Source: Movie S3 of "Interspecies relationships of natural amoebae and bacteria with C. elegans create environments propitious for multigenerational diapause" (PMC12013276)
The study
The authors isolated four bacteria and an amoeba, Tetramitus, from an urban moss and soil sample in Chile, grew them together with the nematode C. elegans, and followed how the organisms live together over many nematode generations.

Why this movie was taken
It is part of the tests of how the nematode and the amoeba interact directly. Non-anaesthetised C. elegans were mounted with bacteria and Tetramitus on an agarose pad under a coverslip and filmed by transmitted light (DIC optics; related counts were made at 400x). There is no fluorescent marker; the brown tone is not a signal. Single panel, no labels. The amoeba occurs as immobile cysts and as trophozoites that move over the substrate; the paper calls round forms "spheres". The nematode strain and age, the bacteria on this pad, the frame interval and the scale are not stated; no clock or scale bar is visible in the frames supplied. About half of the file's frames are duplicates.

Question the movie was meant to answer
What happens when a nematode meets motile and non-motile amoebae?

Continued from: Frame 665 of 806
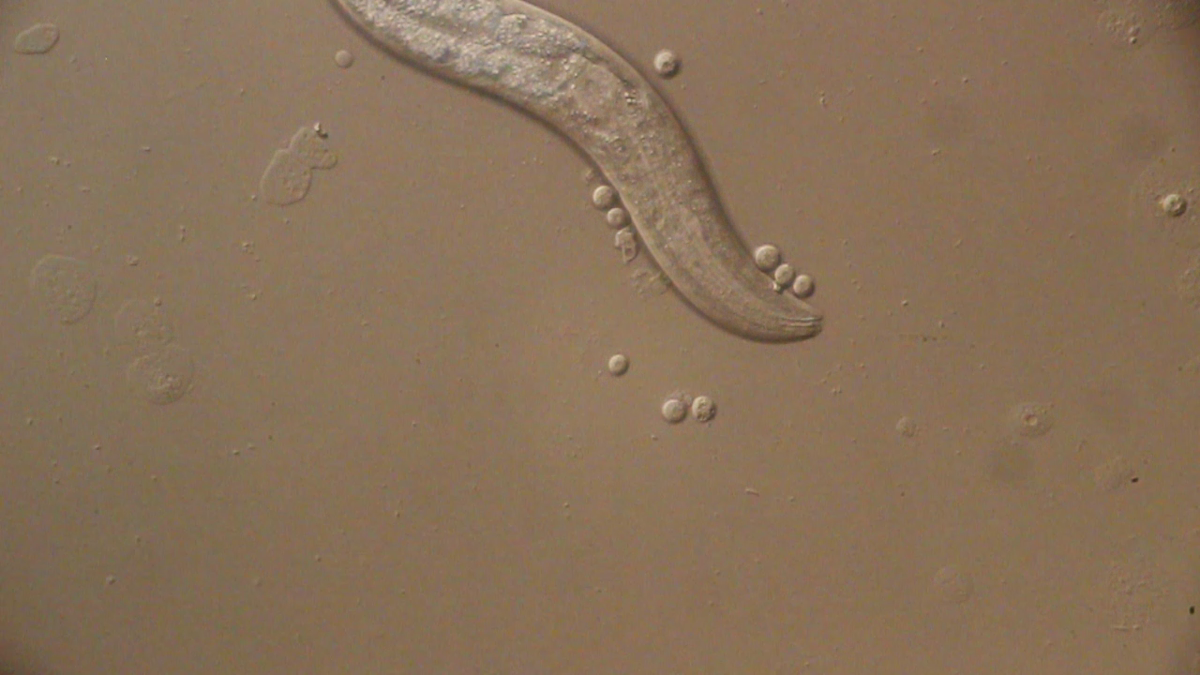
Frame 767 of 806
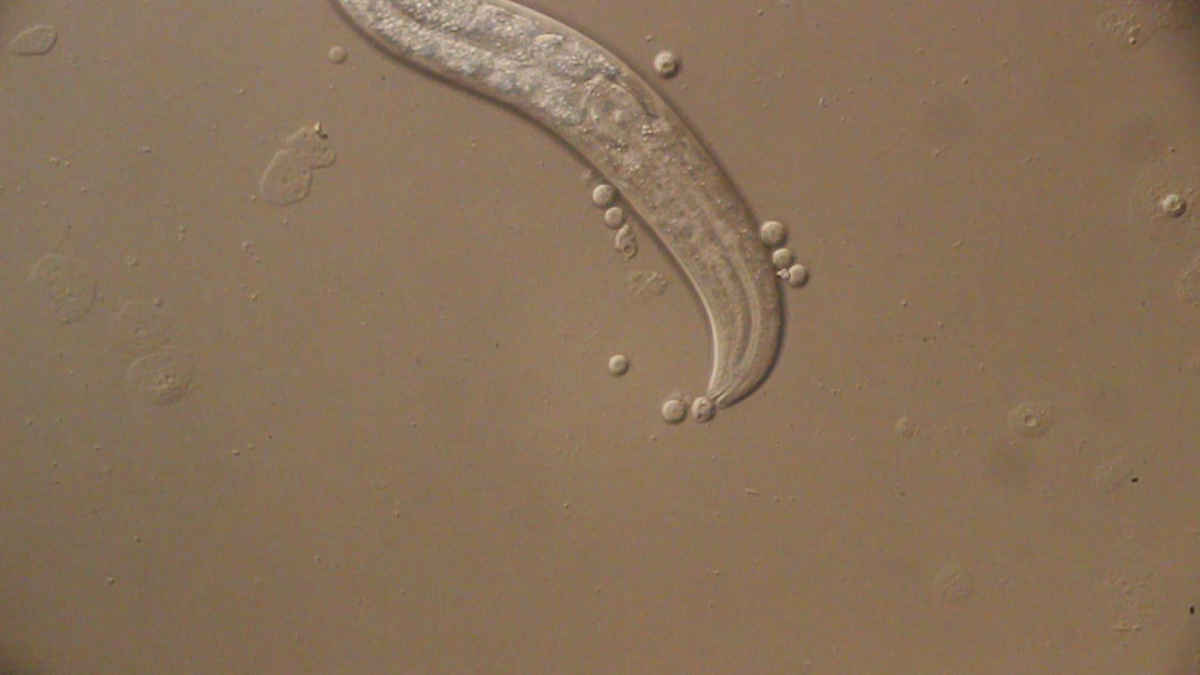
The worm leaves the outer-curve spheres uneaten and brings its lips to another round cell, after creeping forward and making one slow and one fast neck bend. It first curls slowly outward around the cluster while the body advances about one and a half sphere diameters, passing its lips near or against the last sphere, which stays whole although the pharynx pumps about every 12 frames. It then sweeps past straight toward the inner curve, accelerating as inner-curve neck muscle probably shortens and the opposite side relaxes. The terminal bulb has almost stopped by then, so this second bend is a head search and not crawling.

The sweep ends with the lips against the granular member of the pair the worm backed away from earlier. Its mottled interior suggests a vacuolated, rounded amoeba, perhaps encysting. It has neither moved nor deformed, but contact has just begun, so feeding is untested.

The bulging neck turns the outer row slightly tailward, and the scrap follows, so these cells probably stick weakly to one another. The inner-curve pair and irregular trophozoite stay put, while the hollowing neck exposes a granular patch, either a flattened amoeba or bacteria.

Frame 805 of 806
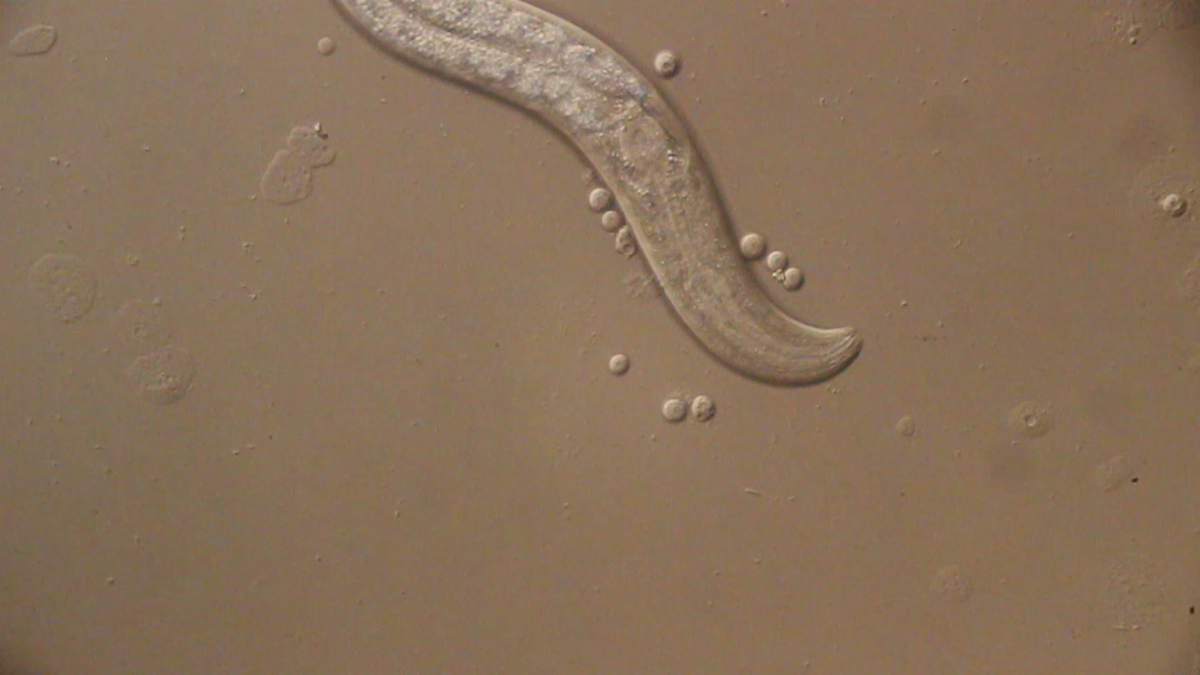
The worm leaves the granular round cell uneaten and swings its head outward again, now while creeping forward. Its lips stay against the cell only briefly, then pull away fast. The cell remains whole and beside its partner, so it is neither drawn in nor stuck to the lips. Its mottled interior therefore did not make it visibly vulnerable, though the contact was short and off-centre.

The terminal bulb advances steadily as the head curls outward in an S-shape, consistent with a tailward body wave and shortening of outer-curve neck muscle. The sphere farther back slides tailward as before, supporting transport by the bending body or trapped fluid. The largest outer-curve sphere follows the hollowing neck more than its neighbours do, which fits weak adhesion or fluid drag. The irregular trophozoite stays put.

Across the movie, rounded cells survive repeated lip contact, while one trophozoite was probably eaten. This suggests that rounding or encystment protects, but a single meal whose swallowing was not seen cannot prove it.

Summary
*C. elegans* and *Tetramitus* share a pad with bacteria, which both can eat. The worm searches by bending its neck muscles alternately and feeds through a pharynx that visibly pumps, its lumen opening about every 10 to 12 frames. After a slight advance it backed up from about frame 69 to 217, roughly ten sphere diameters, pausing near frame 145 and swinging its head throughout, while the amoebae beside it barely responded. The retreat ended just after its lips met a trophozoite. The worm then stood still and pumped, and by frame 309 the cell was gone except for a small remnant. From frames 359 to 805 the lips met several rounded cells and left all whole, while the worm crept back slightly, then from frame 563 advanced in stages, and its bending body pushed cells aside.

The pair ahead of the mouth is the one first lying beside the neck, left behind when the worm reversed, so it was not stuck to the cuticle. The frame interval is unknown. If one pump takes 0.2 to 0.3 s, as reported for worms on food (PMC11427329), the movie lasts only about 15 to 20 s.

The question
The movie answers this partly. The worm probably eats one trophozoite: it reaches the lips near frame 205, leaks and fades over many pumps, and vanishes at the mouth between frames 305 and 309. Passage down the pharynx was not seen, so some of it may have dispersed outside. Rounded, non-motile cells survive lip contact (frames 187–195, 461–511, 611–629 and 767–777), including several pumps around frames 475–495, and are only pushed or left in place. Neither form clearly repels the worm, and no amoeba visibly harms it. Motility itself was hardly tested. The eaten cell changed shape like a live trophozoite, but its move to the lips was probably passive. One oval trophozoite crept about two thirds of its length between frames 161 and 805, far from the worm. The contrast may therefore reflect softness or a wall, and here it rests on one meal. In the study's companion Movie S4, an elongated amoeba also disappears at a worm's lips, and a round cell stays whole there, which fits the same contrast.

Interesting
First, the trophozoite lost more than half its contrast at the lips, with granules bulging toward the mouth, before it disappeared, while a rounded neighbour stayed unchanged. Pumping may burst a soft amoeba and draw it in piecemeal. Confidence is moderate. Fast, high-magnification filming of labelled trophozoites, in wild-type and pumping-defective worms, would show whether material enters the pharynx.

Second, one sphere farther back slid tailward by eight or more cell diameters between about frames 217 and 437, although the body beside it hardly moved. It then drifted headward until about frame 563 and tailward again once the worm advanced. A second sphere kept pace with it from frames 257 to 359. Adhesion to the cuticle cannot explain this; trapped fluid stirred by the bending worm is likelier, and gliding is not excluded. The movement is fairly certain, its cause much less so. Inert beads of similar size, with and without a coverslip, would test passive transport.

Third, the outer-curve spheres and their scrap were pressed from a triangle into a row, yet stayed together (frames 359 and 805). Weak cell-to-cell adhesion could keep cysts clustered and harder to swallow, but confinement could do the same. Confidence is low. Calibrated flow or optical tweezers could measure adhesion, and feeding worms single or clustered cysts would test protection.

